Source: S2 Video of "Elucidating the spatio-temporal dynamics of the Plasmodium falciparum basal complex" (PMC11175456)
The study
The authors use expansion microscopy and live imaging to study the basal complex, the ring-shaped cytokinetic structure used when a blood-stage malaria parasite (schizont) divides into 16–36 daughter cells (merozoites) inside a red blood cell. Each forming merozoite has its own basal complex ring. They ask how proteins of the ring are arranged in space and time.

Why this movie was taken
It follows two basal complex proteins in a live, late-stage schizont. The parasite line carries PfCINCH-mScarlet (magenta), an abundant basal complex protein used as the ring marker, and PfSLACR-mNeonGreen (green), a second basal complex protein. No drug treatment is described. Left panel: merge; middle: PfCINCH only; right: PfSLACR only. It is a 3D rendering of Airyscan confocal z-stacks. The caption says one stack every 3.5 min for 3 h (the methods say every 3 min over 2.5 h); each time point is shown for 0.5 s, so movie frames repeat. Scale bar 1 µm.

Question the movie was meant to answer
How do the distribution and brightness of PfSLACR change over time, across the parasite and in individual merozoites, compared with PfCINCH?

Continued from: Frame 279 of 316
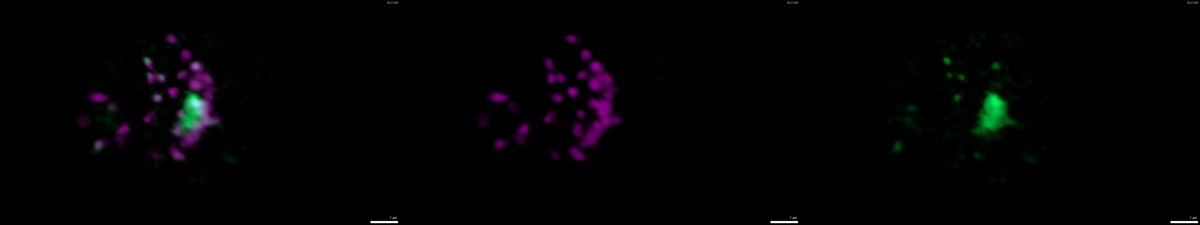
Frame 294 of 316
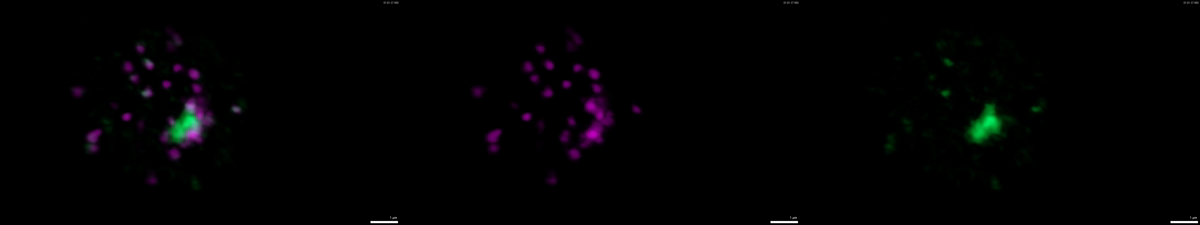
The daughters disperse further in this single step of about 3 min, so more merozoites now appear physically free of one another. PfCINCH spots spread to nearly 6 µm, and the upper part of the crescent resolves into separate round spots, so at least that part held tightly packed individual daughters. About 20 spots about 0.3 µm wide are distinct outside the remaining crescent, fitting one contracted basal remnant per merozoite within the expected 16–36. A few look smeared, probably from movement during the stack. In other work, the vacuole rounds up and ruptures some 8–10 min before egress, releasing merozoites into the red cell (PMC13183284); that could be happening here, but no membrane is labelled. The spots still fit within a red cell's width, so egress is not shown.

PfSLACR stays concentrated in one compact mass of roughly 1 µm while the spots around it scatter. The mass shifts by about 0.6 µm together with the remaining crescent but does not break up, as a residual body left among departing daughters might behave. Only a few spots keep PfSLACR, often displaced to one side, which motion between channels could explain. PfCINCH persists on the separated spots without obvious further dimming, so the loss I suspected at frame 279 is not supported.

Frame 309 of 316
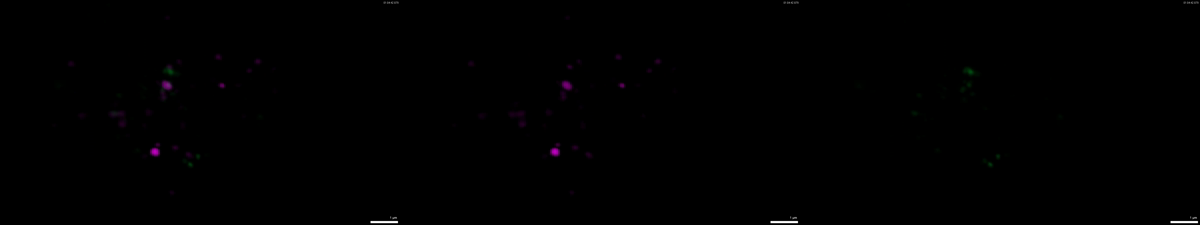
The schizont has most likely ruptured and released its merozoites during this single step of about 3 min. The group of spots gives way to about 20 PfCINCH spots scattered sparsely over roughly 8 µm, and the dense crescent is gone, so daughters overlapping there have probably separated too. The last of the PfSLACR speckle that outlined the old compartment is now largely missing. It had already faded strongly over the preceding stacks, so it supports loss of the surrounding red cell only weakly. In other work the red cell membrane opens abruptly after the vacuole has broken down (PMC13183284), so one step could contain it, but no membrane is labelled and rupture itself is not seen.

A few spots keep strong PfCINCH while most are very faint. Because the dimming is uneven, merozoites leaving the imaged volume or moving during the stack explain it better than bleaching or synchronous PfCINCH loss.

The 1 µm PfSLACR mass is no longer present; only small patches remain, mostly beside PfCINCH spots rather than on them. The mass may have dispersed or drifted away, so its identity as residual body remains unproven.

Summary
Each merozoite's basal complex normally rides the growing membrane edge and narrows to separate the daughter. Here PfCINCH and PfSLACR began together in a crowded array about 3 µm across, already more compact than the wide-ring stage. The 22 stacks are 3.1 min apart and span about 65 min by the on-screen clock, not the stated 2.5–3 h. The proteins stayed matched for about 25–28 min (to frames 114–129) while the array's outline slowly shrank by about a quarter. PfSLACR then fell behind PfCINCH from about 31 min (frame 144), first in the lobe. On PfCINCH-labelled structures it went from slightly above PfCINCH to about three quarters by 37–40 min (frames 174–189) and just over half by 49 min (frame 234), while PfCINCH resolved into spots about 0.3–0.4 µm wide. From 52 to 62 min (frames 249–294) the spots dispersed, so many daughters had probably been cut free, and the remaining PfSLACR condensed into a mass about 1 µm wide. Between 62 and 65 min (frame 309), sparse scattered spots suggest egress. Ring closure and membrane rupture were never seen directly.

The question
The movie answers this partly. Across the parasite, PfSLACR matches PfCINCH (frames 1–129), then becomes locally depleted (144–189), and then falls well below it on most structures (234). Most dispersed PfCINCH spots lack it (279–294). PfSLACR therefore probably leaves the basal complex late, before most daughters disperse, whereas PfCINCH stays on their remnants. Bleaching alone is unlikely: the loss is uneven, the remaining PfSLACR mass stays bright, and in a recording of the same line imaged far less often another schizont also releases mostly PfSLACR-poor spots beside a PfSLACR-rich patch. A uniform channel offset is below 0.1 µm while the array is intact. For individual merozoites the answer is weak: rings overlap until they separate, so no ring can be followed through PfSLACR loss, and a few spots still carry PfSLACR. Motion and display scaling limit brightness comparisons, especially at frame 309, and this is one schizont.

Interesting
First, PfSLACR loss looks uneven. The shoulder projection carries less PfSLACR, relative to PfCINCH, than the array average in every stack where it can be measured (frames 9–204), and the lobe loses it before the flank (144–189). Daughters may mature slightly out of step. I am moderately confident of the unevenness, less of the reason. Faster imaging of resolved single rings, measuring diameter and both intensities with the fluorophores swapped, would test it.

Second, a PfCINCH-poor PfSLACR cluster persists and condenses (frames 204–294). Its signal does not grow while PfSLACR elsewhere falls, so part may be left in the residual body and the rest degraded. I am fairly confident of the cluster but not of its identity. Residual-body and membrane markers, with photoconvertible PfSLACR, could trace its source.

Third, the daughters spread to 5–6 µm over about 10 min before the likely egress step (frames 249–309), close to the 8–10 min between vacuole rounding and egress reported elsewhere (PMC13183284). Separation probably precedes release. I am moderately confident, since no membrane is labelled. Vacuole and red-cell membrane markers, with the egress blockers Compound 2 (a PKG inhibitor) or E64, could order these events and show whether PfSLACR loss needs egress signalling.

